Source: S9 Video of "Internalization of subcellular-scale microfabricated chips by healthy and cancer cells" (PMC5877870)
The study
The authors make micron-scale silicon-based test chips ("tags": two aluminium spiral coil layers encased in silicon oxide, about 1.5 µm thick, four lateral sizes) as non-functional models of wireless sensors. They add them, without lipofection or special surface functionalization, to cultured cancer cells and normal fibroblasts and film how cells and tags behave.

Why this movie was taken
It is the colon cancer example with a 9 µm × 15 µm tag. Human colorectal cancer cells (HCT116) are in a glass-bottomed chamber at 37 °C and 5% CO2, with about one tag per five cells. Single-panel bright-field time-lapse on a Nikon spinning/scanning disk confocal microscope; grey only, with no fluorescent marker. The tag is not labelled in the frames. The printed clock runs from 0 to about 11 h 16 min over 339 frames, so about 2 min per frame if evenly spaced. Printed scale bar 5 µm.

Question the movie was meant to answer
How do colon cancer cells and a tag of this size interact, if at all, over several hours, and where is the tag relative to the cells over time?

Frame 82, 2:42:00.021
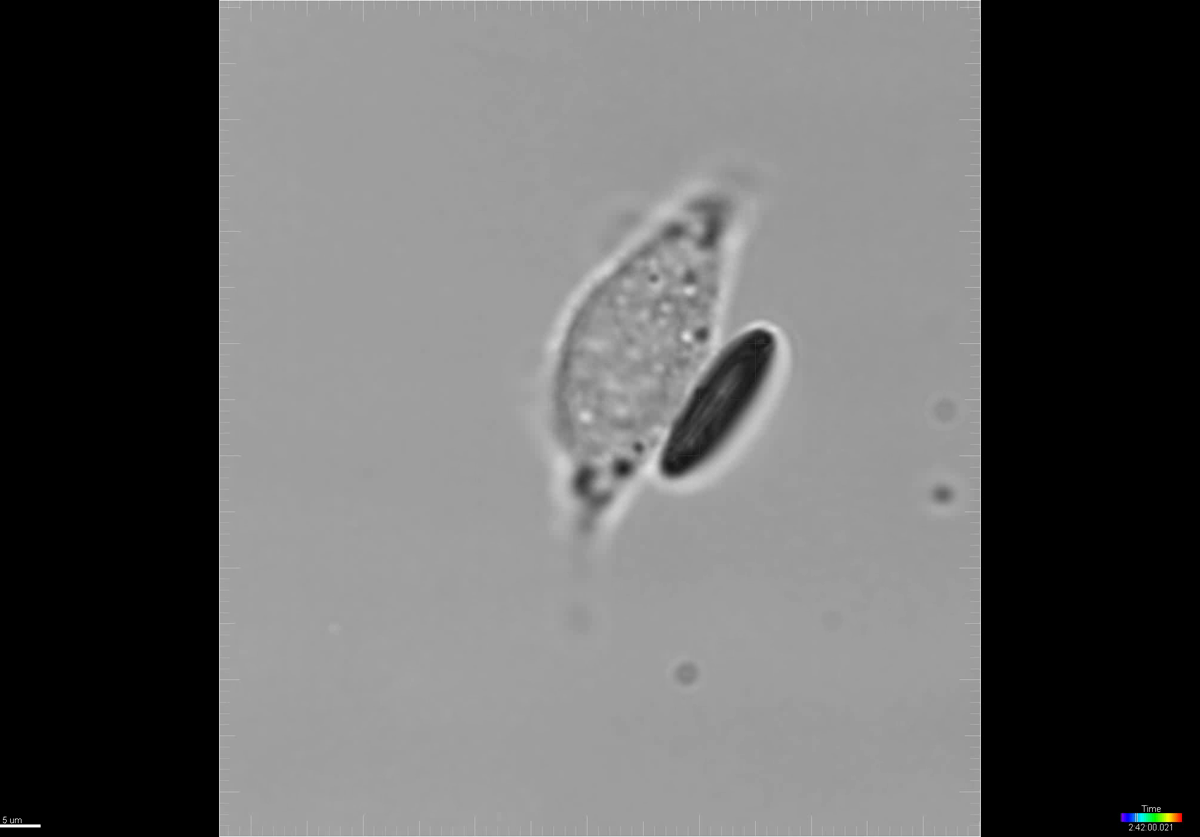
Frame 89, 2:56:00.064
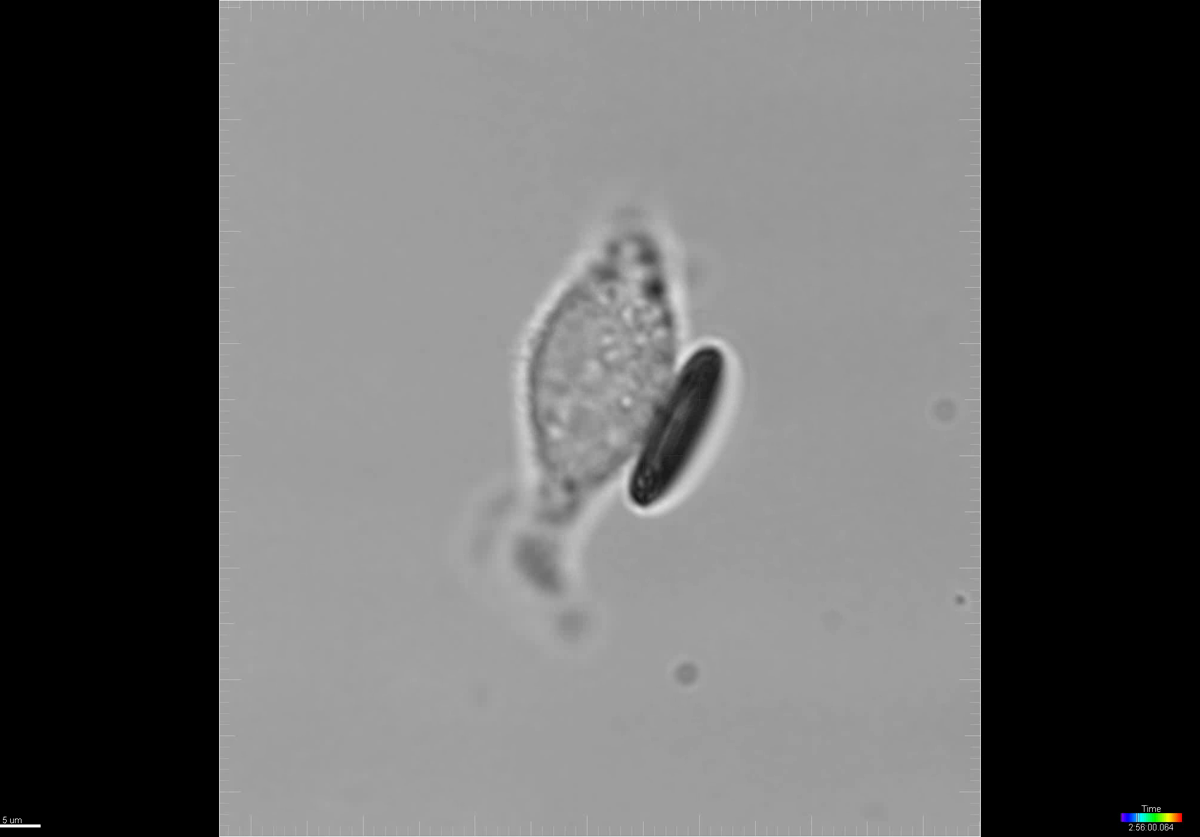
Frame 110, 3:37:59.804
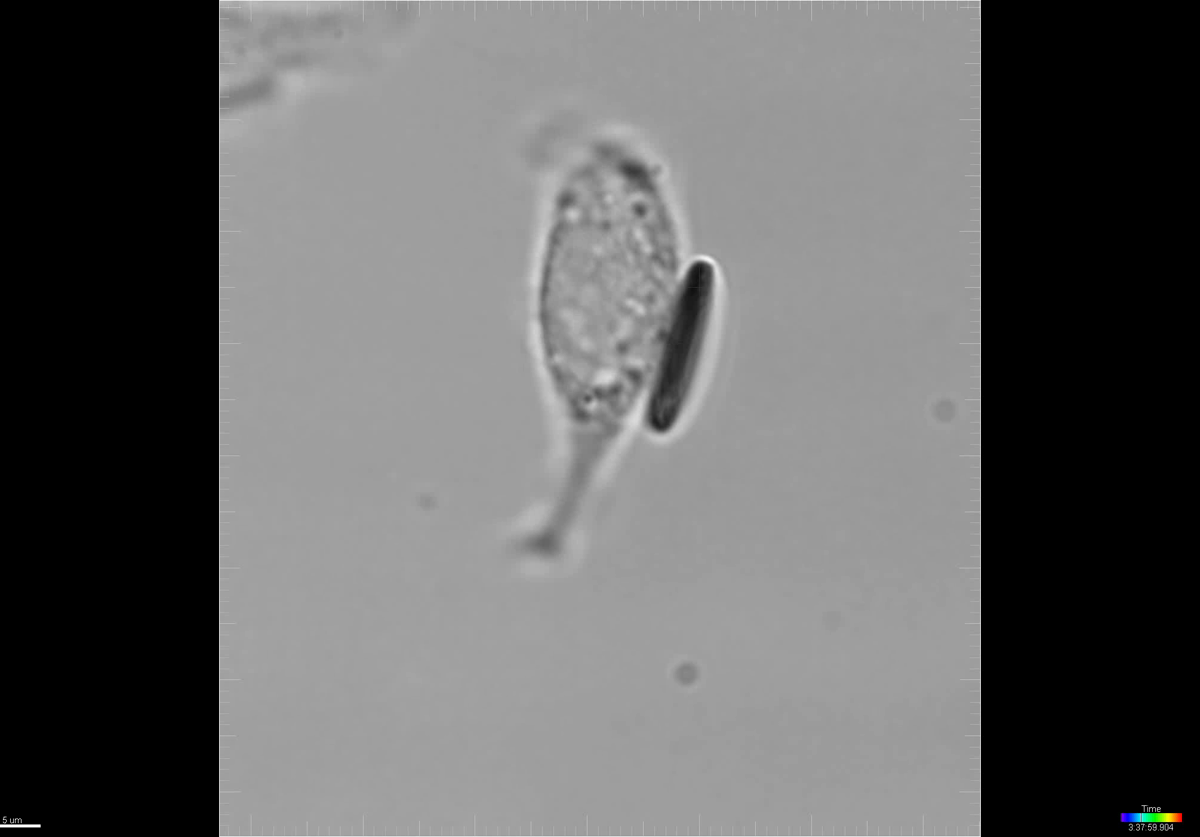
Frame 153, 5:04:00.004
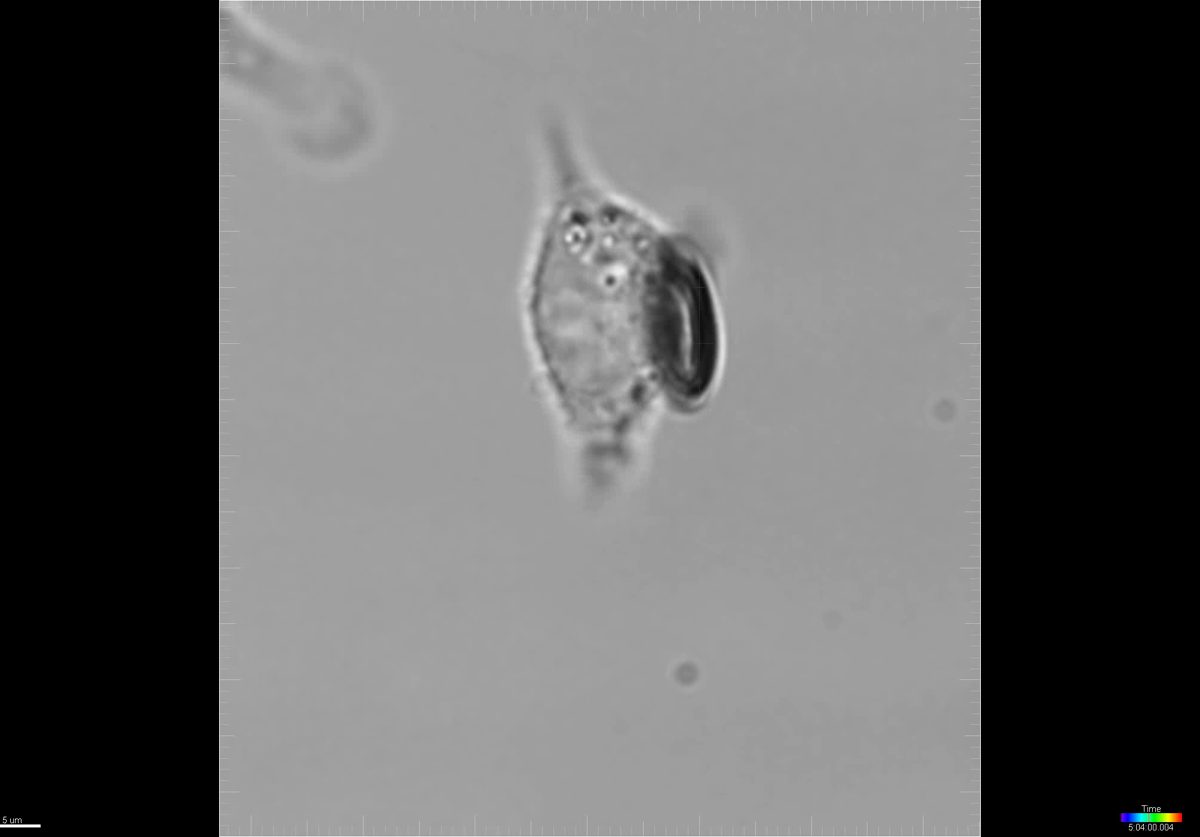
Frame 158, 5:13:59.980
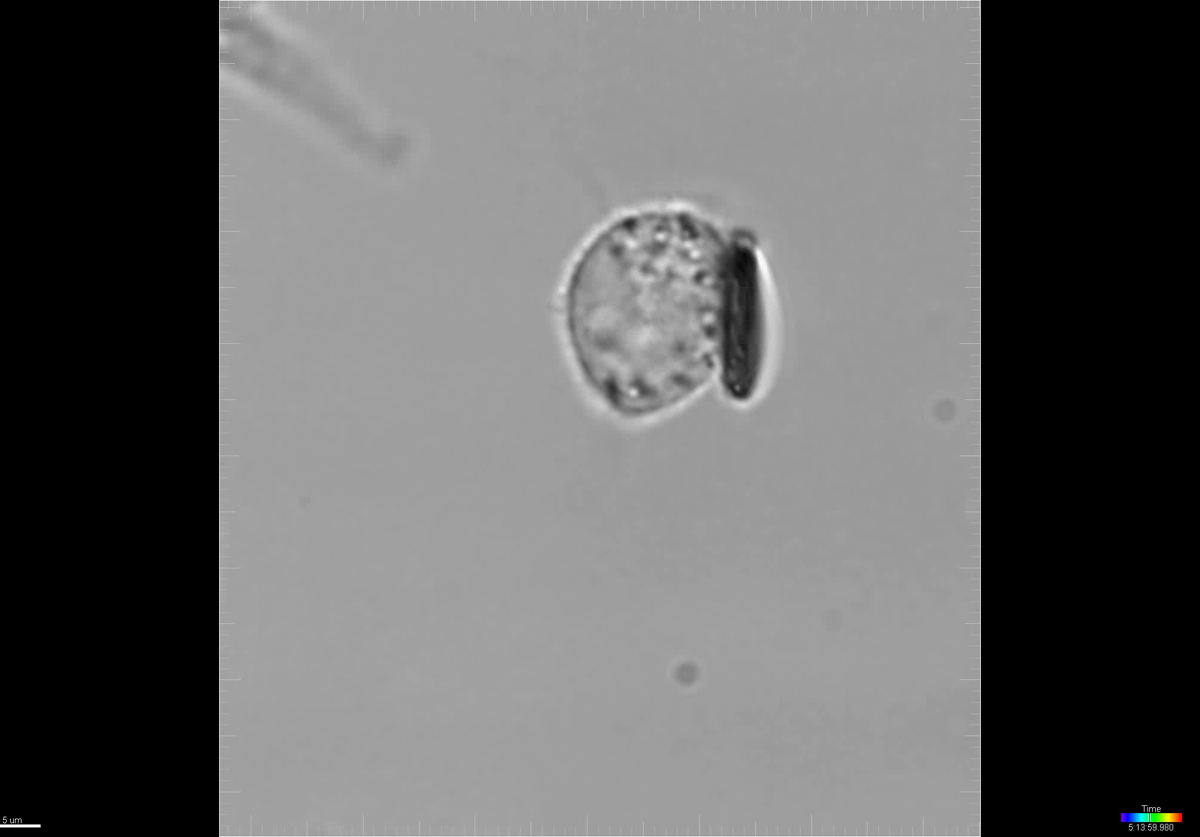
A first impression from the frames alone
Broad-face attachment stalls for about four hours; the tag is drawn in only after it turns and tips at the contact. Seen: from about 2:42 the tag stands on edge, probably with its broad face against the flank. It stays on the outside through migration, reversal and rounding. It enters the outline only after its apparent length shortens (about 6:28-6:40), it swings in the plane, and it turns steeply again by 7:10-7:22, when the cell margin tapers smoothly past it. Established: in phagocytes, the local particle shape at the contact point can decide between spreading over a flat side and internalising from a curved or narrow end. Inference: a colon cancer cell may face the same geometric barrier with a thin plate. Flat contact would give strong adhesion but frustrated uptake, and cortical torque that turns the plate would be the step that permits entry. This could explain the long, variable delay better than slow membrane growth alone. The partial shortening and re-lengthening near 6:40-6:54 shows that one tilt was not enough.

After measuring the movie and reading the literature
Chip's tilt is not shown to permit entry
In one filmed colon cancer cell, a small chip stood against the cell's side for about four hours and seemed to sink in only after the cell rounded and the chip tilted, but a melanoma cell covered a similar chip while it stood on edge, so the film does not show that tilting lets chips in.

No test here can show cause. The proposed gate needs many encounters in 3D with membrane and actin markers; this movie gives one tag, one cell and one bright-field plane. The comparison that could be made came out mostly against it.

What is seen (1 of 1 HCT116 cell). A 9 x 15 um plate becomes upright against the cell's flank at about 2:42 and stays at its margin for over four hours. Its apparent length then falls, from a mean of 161 px (frames 156-180) to 123 px (194-215), with one partial recovery, and the outline becomes smooth past it at about 7:12-7:22. The first reader's description is largely right.

Three corrections matter. First, the tag rolled between 3:52 and 5:08, showing up to 0.7 of its full width, then stood up again without entering. Second, the cell changed first: it rounded from about 5:08, while length loss began near 6 h. Through that loss the projected long axis stayed mostly near-tangential (means 86 and 78 degrees), although one late reading is 60 degrees, so some turning relative to the cell remains possible. Third, entry at 7:22 is not shown. From 8:10 to about 9:45 a blurred dark margin lies outside the bright rim; only from about 10 h is the tag within a sharp outline, and inside cannot be told from above or below.

Other movies. 0 of 5 give a clean repeat. In S1 (melanoma, same tag size) a bulge covers the outer face in about ten frames (84-94) while the tag stays edge-on; the paper prints this in Fig 2a. This speaks against tilt being needed during covering. It is not a perfect counterexample: that tag had rolled earlier, and the cell type differs. S6 looks similar to the claim but is unresolved in depth.

Against my own reading: the round HCT116 cell kept the tag outside for about two hours, and the S1 cell covered its tag when spread rather than round. So rounding is not shown to be the trigger either. I hold broad-side adhesion followed by slow wrapping or rolling with the cell at about 50%, as inference. Overlap in projection, a geometric gate and cell stress remain open.

Print. The paper plots this event in a supplementary series and reports slow colon uptake, with no orientation discussion in the parts read. Among papers opened, chip shape is known to alter macrophage uptake. What is new is a description of one event, hence low interest.

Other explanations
(a) Geometric gate: flat contact frustrates uptake and torque turns the plate to allow entry (about 15%). For: entry into the outline follows foreshortening in this 1 cell; late angle scatter; S1 tag rolled before it was covered; S6 lower tag tilts before overlapping its cell. Against: S1 covering itself proceeds while edge-on; the earlier roll here led to no entry; no sustained end-first approach in the plane.
(b) The tag is above or below the round cell and 'entry' is overlap in projection (about 20% as the full account; likely part of the 7:22-9:40 appearance). For: dark margin outside the rim until 9:40; single plane. Against: smooth outer contour at 7:12-7:30 and a tag framed within a sharp outline for over an hour at the end; the authors treat this event as internalization.
(c) Cell stress, death or mitotic arrest drives rounding and passive covering (about 10%). For: lasting rounding with blebs at about 8:17-10:00 and no re-spreading. Against: no viability marker; sharp outline at the end.
Remaining ~5%: other.

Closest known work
Nearest opened: PMC5877870, the source paper: same event plotted, plus Fig 2a covering with the tag edge-on; no orientation claim in the parts read. What is left as new is only the description of one tag's on-edge wait, roll, and late foreshortening.
PMC11388147 (opened at keyword passages): polysilicon microchips and RAW macrophages; shape changes association and uptake; in those passages orientation appears only for scattering and image classification; it cites Herd et al. 2013 on geometry and surface orientation influencing uptake mode (seen only as a citation). Same: micromachined chips, shape matters. Differs: macrophages, cytometry, no turning.
Not opened, abstract openings only: PMC2850372 (macrophage attachment depends on size and shape); PMC2991294 (zipper model, particle shape); PMC11025115 (rod orientation and curvature in vesicle wrapping); PMC7416115 (Dictyostelium and geometrically diverse bacteria); PMC7279308 (3x3 um silicon chips in HeLa).
The phagocyte result on local contact shape was recalled, not found by search.

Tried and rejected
'Tag inside body hull' segmentation was too noisy to time entry (values ~0.1-0.7 before entry); used only for the late stage. A first cell segmentation returned no output and was rewritten. Repeated frames checked and rejected. S6 lower tag: edge-on at a round cell (frames 66-92), tilting at 96-112, overlapping the cell by 132-154; looks similar, but z position is unresolved and it moved around during the contact, so not counted. S10: a tag lying flat; cell outline appears around it by frames 78-86, near or before the steep tilt at 86-96; judged by eye. S11: tag flips to a face view by frame 7, with cell around or below. S2: tag already over the cell at the start. My own first wording, that S1 was covered 'without any tilt', was rejected: that tag rolled earlier, in frames 10-75.

